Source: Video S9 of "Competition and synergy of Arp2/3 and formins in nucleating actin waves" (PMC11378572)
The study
The authors use rat basophilic leukemia (RBL-2H3) mast cells, whose cortex shows travelling actin waves, to ask how two classes of actin nucleator, the Arp2/3 complex and formins, relate to each other. They image fluorescently tagged proteins by TIRF microscopy and perturb them with mutants and drugs.

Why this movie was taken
It is part of the acute Arp2/3 inhibition experiments. Cells co-express GFP-mDia3 (a formin; left) and mCherry-Arp3 (an Arp2/3 subunit; right), shown as the same field in two panels. CK-666, an Arp2/3 inhibitor, is added during filming, first at 50 µM, then 150 µM; labels mark the dose. Grayscale is inverted: darker means more signal. Below each panel is a kymograph taken along the white dashed line, with bars marking the drug periods and blue triangles marking the current time. Frames are 3 s apart; the clock (min:s) runs from 00:00 to 20:00. Scale bar 10 µm.

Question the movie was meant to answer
How do the mDia3 and Arp3 signals at the cell cortex behave before and after each CK-666 dose, in intensity, pattern and timing?

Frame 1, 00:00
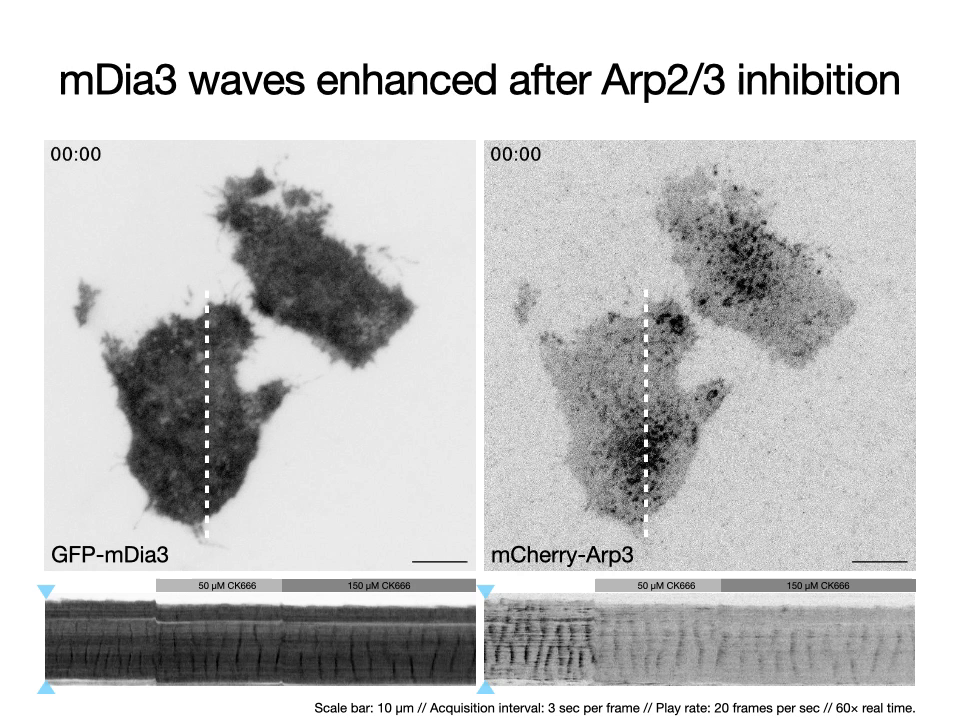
These are the adherent undersides of two RBL mast cells, where TIRF picks out a thin layer of membrane and cortex in which actin assembly recurs as travelling waves. Two nucleators work here. Arp2/3, once activated by WASP-family proteins, builds branched networks off existing filaments, while the formin mDia3, normally released from autoinhibition by Rho-family GTPases, nucleates and elongates unbranched filaments. In other work on these cells, the waves follow cycles of Cdc42 activity and its membrane-bound effectors. CK-666 holds Arp2/3 in its inactive conformation, so the experiment asks whether the formin depends on branched actin, works independently, or is restrained by it, perhaps through competition for actin monomers or shared upstream signals.

No drug is present yet, and Arp2/3 is strongly engaged. Arp3 gathers in dense puncta over part of each cell, in the lower half of the cell crossed by the line and centrally in its neighbour, which probably marks cortex in an active wave phase. mDia3 covers both footprints far more evenly, with only faint mottling, so much of it is probably a diffuse pool near the membrane. One frame cannot show travel, but the pre-drug kymograph has repeated Arp3 bands, roughly two per minute, with weaker mDia3 bands: the cortex is already oscillating.

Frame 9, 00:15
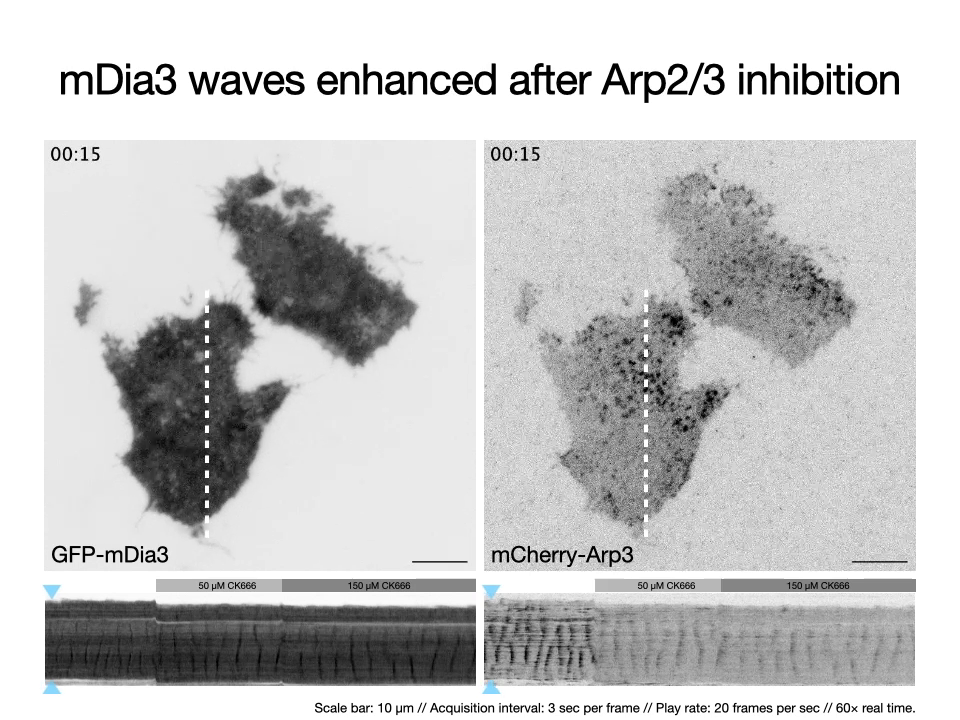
With no drug present, both cells switch their zones of Arp2/3 engagement within 15 s. In the cell crossed by the line, the dense Arp3 field in the lower half is largely gone by 6 s, and by 15 s new puncta fill the upper-middle cortex and the side protrusion. In the neighbour, Arp3 leaves the centre and appears near the far end. About half a cycle has passed at the roughly 30 s rhythm in the kymograph, so opposite regions trading places fits a travelling wave, though alternating activation of separate zones could look similar.

Individual branched-actin patches probably assemble and dissolve in place as upstream activation moves on, with Arp2/3 released as branches come apart. A cluster in the lobe facing the neighbour persists throughout, so some Arp2/3 sites there outlast the wave phase.

mDia3 changes far less conspicuously, but it does join: in the upper-middle cortex it rises by about a tenth at 12–15 s, just where Arp3 is still building. The wave-bound formin is therefore small against its diffuse pool rather than absent, and it may arrive as early as Arp3 or earlier.

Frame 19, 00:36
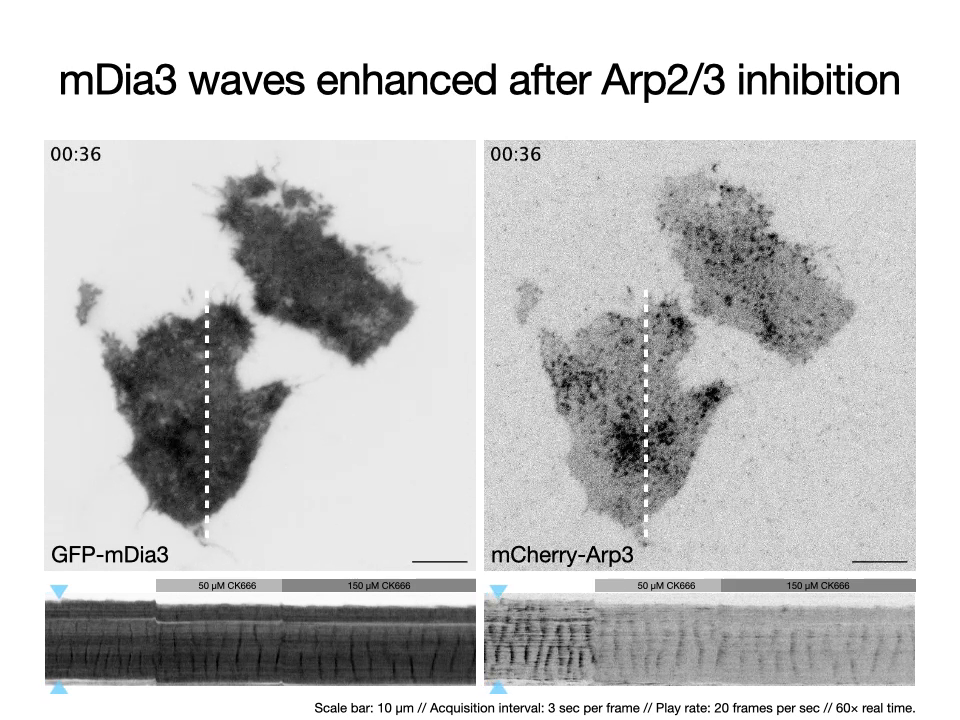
The Arp2/3 activity now travels as a wave. In the neighbouring cell, the Arp3 field sweeps from the far end at 15-18 s, through the middle at 24 s, to the opposite half by 30 s, then breaks into scattered puncta. This ordered passage favours a travelling wave over independently alternating zones. At roughly 1 µm/s, it probably outpaces filament growth, so an upstream activation phase likely spreads while successive patches assemble locally.

In the cell crossed by the line, Arp3 thins from the upper-middle cortex, and by 36 s dense patches fill the lower centre and left flank. The lower half has re-engaged about 36 s after its first episode, close to the kymograph rhythm. Arp3 persists near the tip of the side protrusion, perhaps in a steadier protrusive network.

The formin joins this wave and gets there first in the neighbour. mDia3 rises in the half nearest the lobes at 24–27 s and has already dropped back by 30 s, when Arp3 peaks at the same place. In the lined cell, mDia3 is modestly enriched at 36 s in the same lower-central and flank regions as Arp3. A lead of a few seconds suggests that mDia3 answers an earlier step of the upstream signal.

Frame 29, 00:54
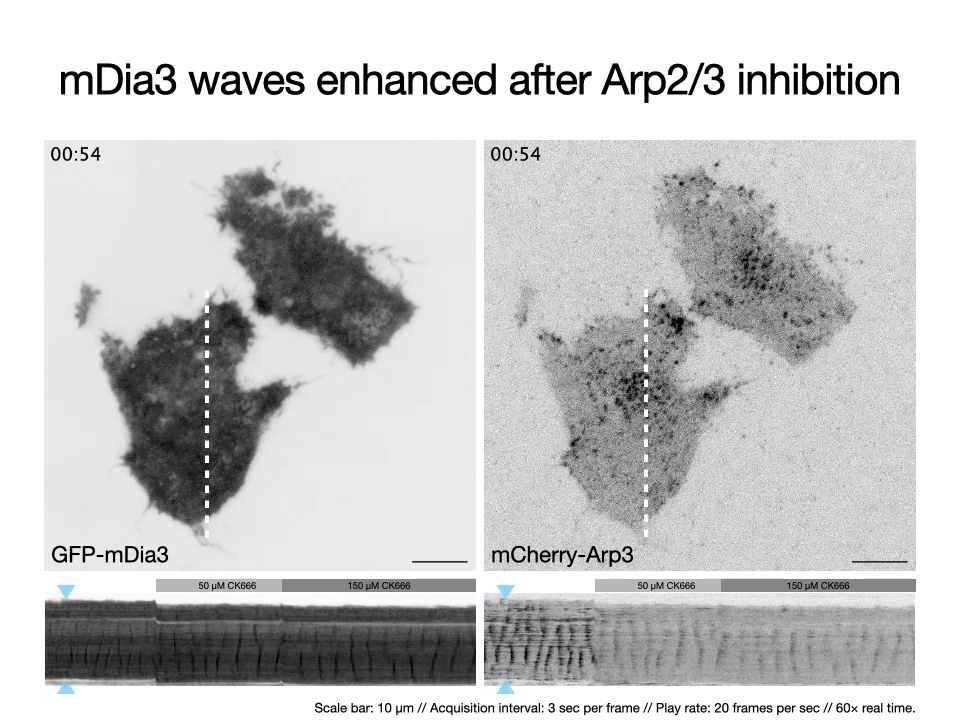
Arp2/3 activity passes through another cycle in both cells, still without drug. In the cell crossed by the line, the lower-central field holds until 39 s but is largely gone by 48 s, when puncta occupy mid-cell. These condense into a compact cluster by 51-54 s, while the left flank mostly empties. The recently active lower cortex stays quiet, as expected if it is refractory, perhaps through delayed inhibitors or depleted phosphoinositides. The neighbour's scattered puncta fade, then a tight central cluster assembles by 54 s, about 30 s after the wave last crossed there. Both new clusters are smaller than the preceding fields, so the rhythm recurs while the recruited area varies.

Arp3 in the side protrusion weakens markedly, so my suggestion of a steadier network there looks wrong; the lobe facing the neighbour does keep its cluster.

mDia3's earlier flank and lower-central enrichment softens, and only slight rises go with the new Arp3 clusters. The share of formin in a wave therefore differs from pass to pass, and in weak passes it is hard to tell from the diffuse pool.

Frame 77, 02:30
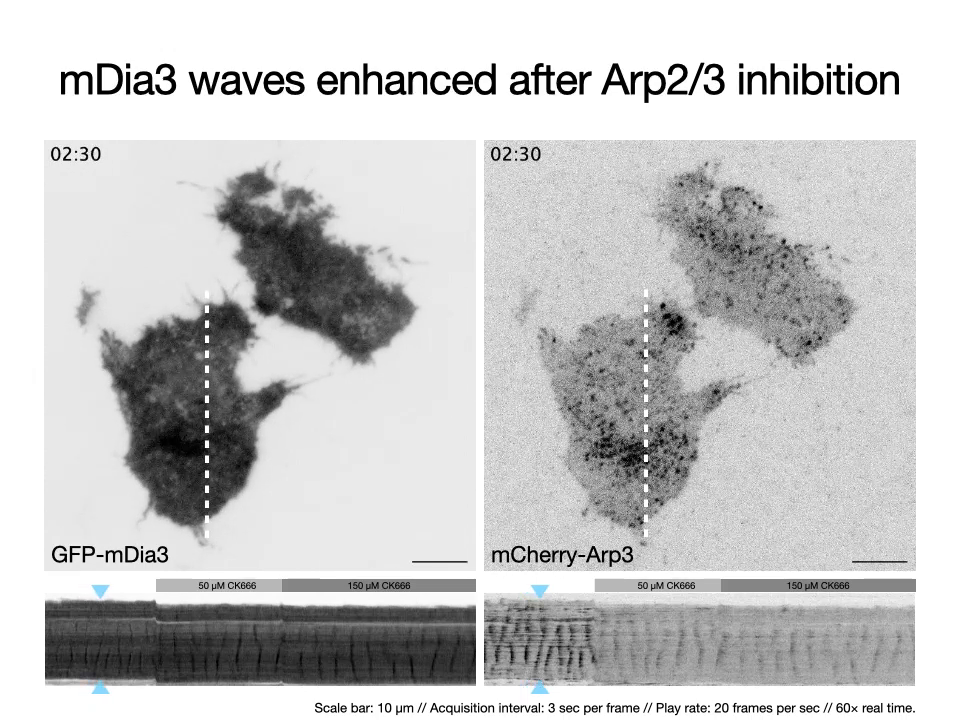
The cortex keeps cycling without drug, and mDia3 now shows its clearest wave-linked recruitment yet. In the cell crossed by the line, Arp3 engages the lower cortex at 01:12, 02:00 and 02:30, alternating with mid-cell activity around 01:42 and 02:15. The neighbour's central field likewise returns at 01:42 and 02:15. Since each patch reassembles after clearing, the upstream activator probably recovers locally between passes.

By 02:27 mDia3 forms a distinct band across the lower-middle cortex, before Arp3 is dense there; by 02:30 Arp3 fills the same place while the band is already weakening. A weaker enrichment accompanies Arp3 at 01:12. The nucleators thus follow each other over the same cortex a few seconds apart, which fits a shared Rho-family input and argues against strict local exclusion. The strong Arp3 field at 02:00 has only a slight mDia3 rise ahead of it, so formin recruitment is not in fixed proportion to Arp2/3 recruitment.

Arp3 persists in the neighbour-facing lobe, while the side protrusion regains it by 02:00–02:15, so its network fluctuates.

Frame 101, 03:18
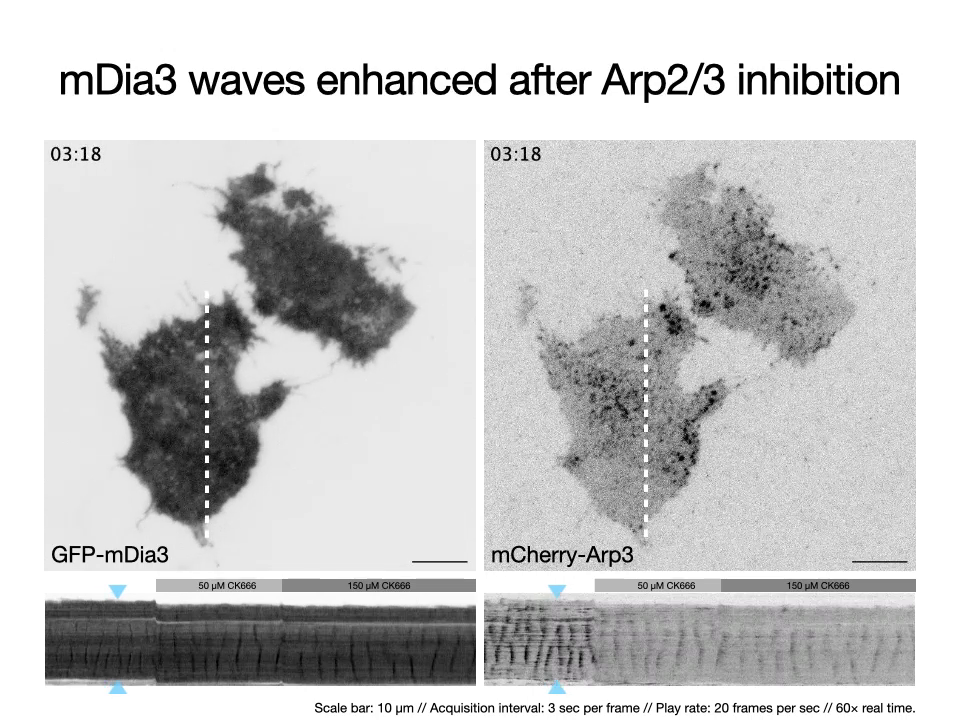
Still without drug, the waves keep a steady rhythm while their routes shift, as expected of an excitable cortex in which each wave goes where the membrane has recovered. In the cell crossed by the line, the Arp3 field moves from the lower-middle cortex into a compact upper-middle cluster within 15 s. A new field appears near the lower tip at 02:54, shifts to the lower side flank by 03:03, then activity gathers mid-cell by 03:12–03:18. The neighbour sends two successive waves from its lobed end toward its centre, about 33 s apart, so that end may recover first or be easier to trigger.

The mDia3 band of 02:30 has dissolved by 03:18, but the formin has not dropped out. A brief mDia3 rise precedes each of the lined cell's next Arp3 fields by about 3–6 s: in the upper-middle cortex at 02:39–02:42, near the lower tip at 02:51 and mid-cell at 03:06. It fades as Arp3 peaks, so the two seem uncoupled if compared only at one instant.

Arp3 persists in the neighbour-facing lobe and builds up again in the side protrusion, while puncta also linger at the neighbour's edge opposite the lobe, possibly a local adhesive or protrusive site.

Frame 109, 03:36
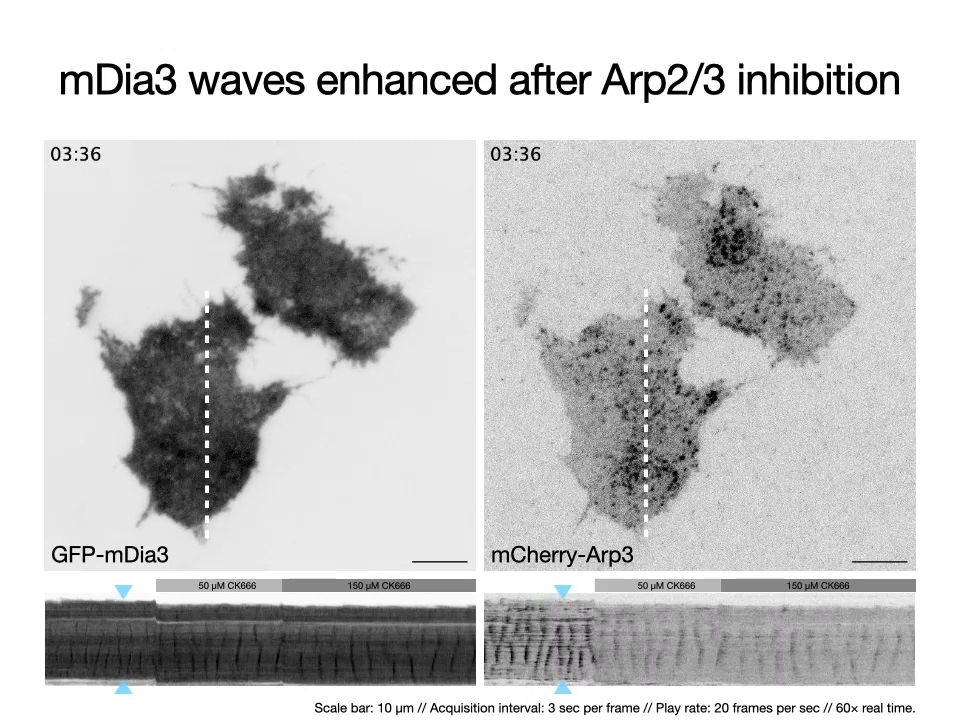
Still without drug, the cell crossed by the line carries one Arp2/3 wave from mid-cell into its lower cortex. The separate mid-cell and flank fields of 03:18 join by 03:27 into a broad oblique band, and by 03:36 the densest Arp3 lies in the lower centre while the band behind it has thinned to scattered puncta. The main activity moves roughly 10 µm in 9 s, matching the earlier estimate of about 1 µm/s, and enters cortex that was quiet at 03:18 and had probably recovered.

The neighbour's central field disperses by 03:27, then a compact, very dense Arp3 cluster assembles near its lobed end by 03:36. A third activation there strengthens the idea that this end is easily triggered.

Both new Arp3 sites are preceded by formin. At 03:30 mDia3 rises in the lined cell's lower centre and at the neighbour's lobed end, where Arp3 is only starting to build; by 03:36 it has left both spots as Arp3 becomes dense. The formin phase is evidently brief, and its early release may let the branched network take over the same patch.

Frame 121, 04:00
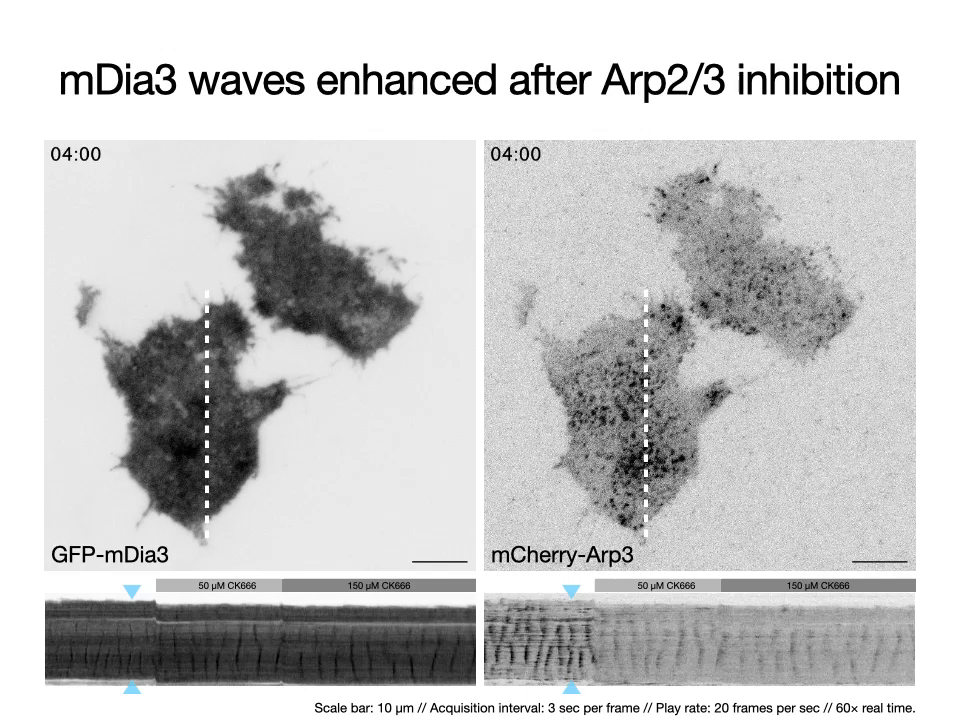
Without drug, the lined cell now runs two Arp2/3 fields at once, and they close on each other, so its cortex has more than one site where activity can start. The lower-centre field of 03:36 shifts to the flank below the side protrusion by 03:48, then re-enters the lower centre by 03:54–04:00, about 24 s after that cortex was last dense. Meanwhile puncta strengthen in the upper-middle cortex and gather mid-cell on the opposite flank by 04:00. If these are true fronts, they should extinguish where they meet, since each leaves refractory cortex behind it.

The neighbour's dense cluster spreads from the lobed end into the centre by 03:48 and fades by 04:00 as puncta return to the lobed end, a fourth activation there.

mDia3 again moves ahead of Arp3. It rises in the lined cell's lower centre at 03:54 and is already receding there by 04:00, when Arp3 peaks, while new mDia3 enrichment lies in the mid-to-lower centre between the converging Arp3 fields. This fits one upstream activation that recruits the formin first.

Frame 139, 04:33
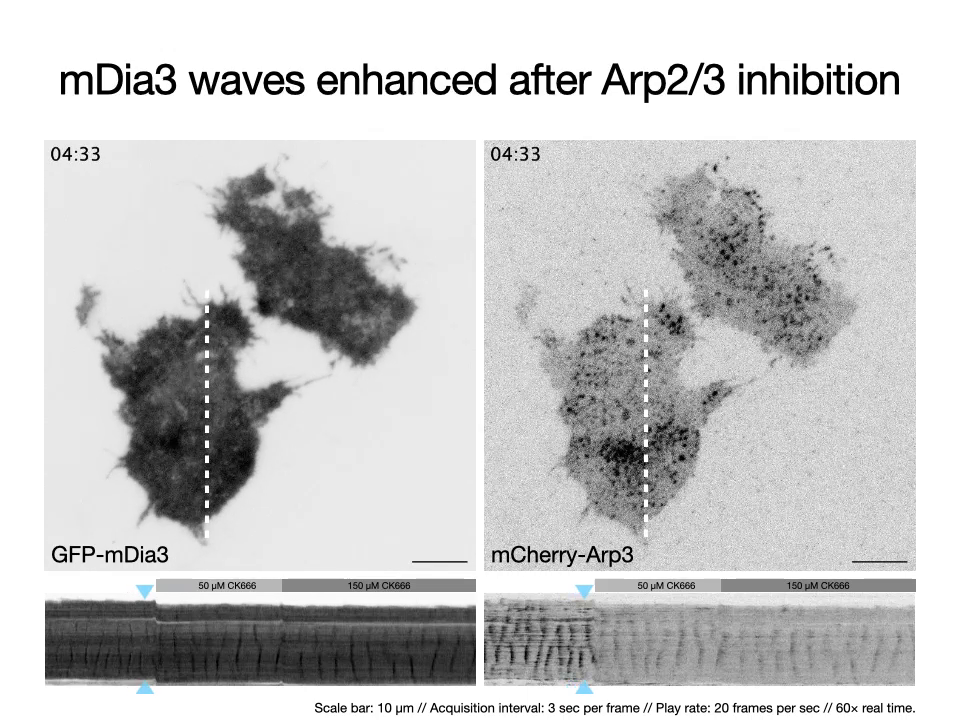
The two converging Arp2/3 fields in the lined cell meet and die out, as I expected of excitable fronts running into each other's refractory cortex. They join along the cell's middle by 04:06, thin by 04:12 and leave mostly scattered puncta by 04:15. No drug is present yet. By 04:24 the lower cortex fires again on the flank below the side protrusion, then the densest Arp3 crosses to the far side of the line by 04:33, roughly 1 µm/s once more.

mDia3 is enriched on that flank at 04:24 and beyond the line by 04:30. By 04:33 it has dropped away beyond the line just as Arp3 becomes densest there, and some mDia3 lies farther along the path. The formin thus runs a few seconds ahead of Arp2/3 over the same route, probably by responding to an earlier signal.

The neighbour's next dense field appears around the centre and the half away from the lobes by 04:24, then gathers nearer the lobed end by 04:33. This reversed route weakens my idea that the lobed end is the preferred trigger.

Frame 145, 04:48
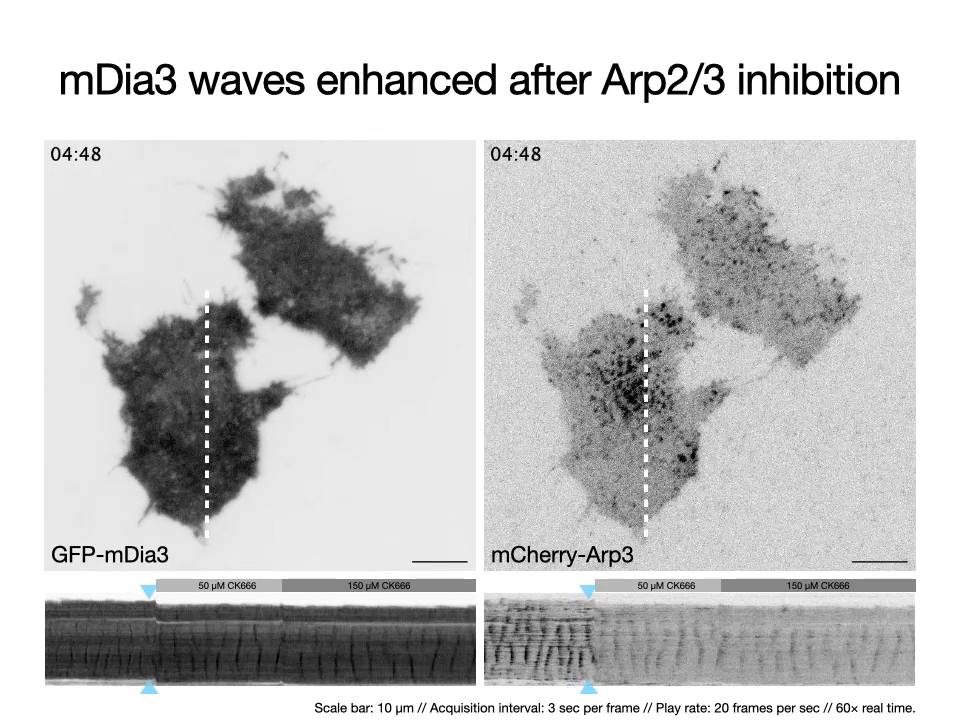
Arp2/3 activity turns through the lined cell in what may be a rotating path, the sort of circulation an excitable cortex can sustain when a front keeps finding recovered membrane. The dense lower field of 04:33 breaks up by 04:39 while puncta strengthen on the upper flank opposite the side protrusion. These spread inward by 04:42 and condense into a dense mid-cell cluster by 04:48, leaving the lower cortex largely clear. Separate activation of the upper flank could look similar. A small Arp3 cluster below the side protrusion may be a remnant or the start of the next field.

The mid-cell cluster is preceded by one of the strongest mDia3 pulses so far: a compact mDia3 patch fills mid-cell at 04:42 and is gone by 04:48, when Arp3 is dense there. The neighbour's field intensifies near its lobed end by 04:39 and disperses by 04:48. At its far end, mDia3 darkens in a corner patch at 04:39, and Arp3 puncta become clearer there at 04:42. Both cells thus show the formin leading.

CK-666 is still absent, but its bar begins about 12 s ahead, so this vigorous cycling is nearly the last untreated baseline.

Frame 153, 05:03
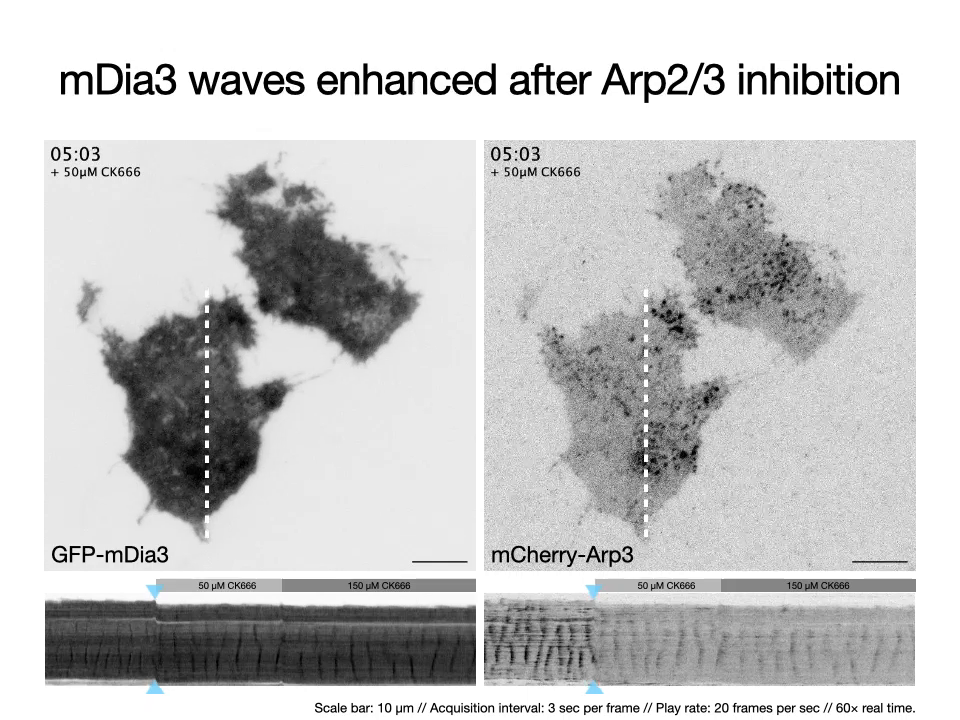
CK-666 is added at 05:00, and at 05:03 Arp2/3 is still assembling in both cells, so this interval captures the last untreated wave and the first seconds of exposure. In the lined cell, Arp3 thins from mid-cell as a dense field fills the flank below the side protrusion by 04:54, then reaches the lower centre at the line by 05:03. This repeats the route seen about 30 s earlier, favouring a recirculating path. The small flank cluster at 04:48 was probably the start of this field.

The neighbour's cortex re-engages as well, with a broad central Arp3 field by 05:03. In the lined cell, mDia3 rises on the flank from 04:51, just before Arp3 fills it, and is then enriched in the lower centre, where it largely overlaps Arp3.

The surviving puncta probably reflect the time the drug needs to enter and act, plus turnover of existing branches. CK-666 blocks new activation more directly than it removes Arp2/3 already in branches.

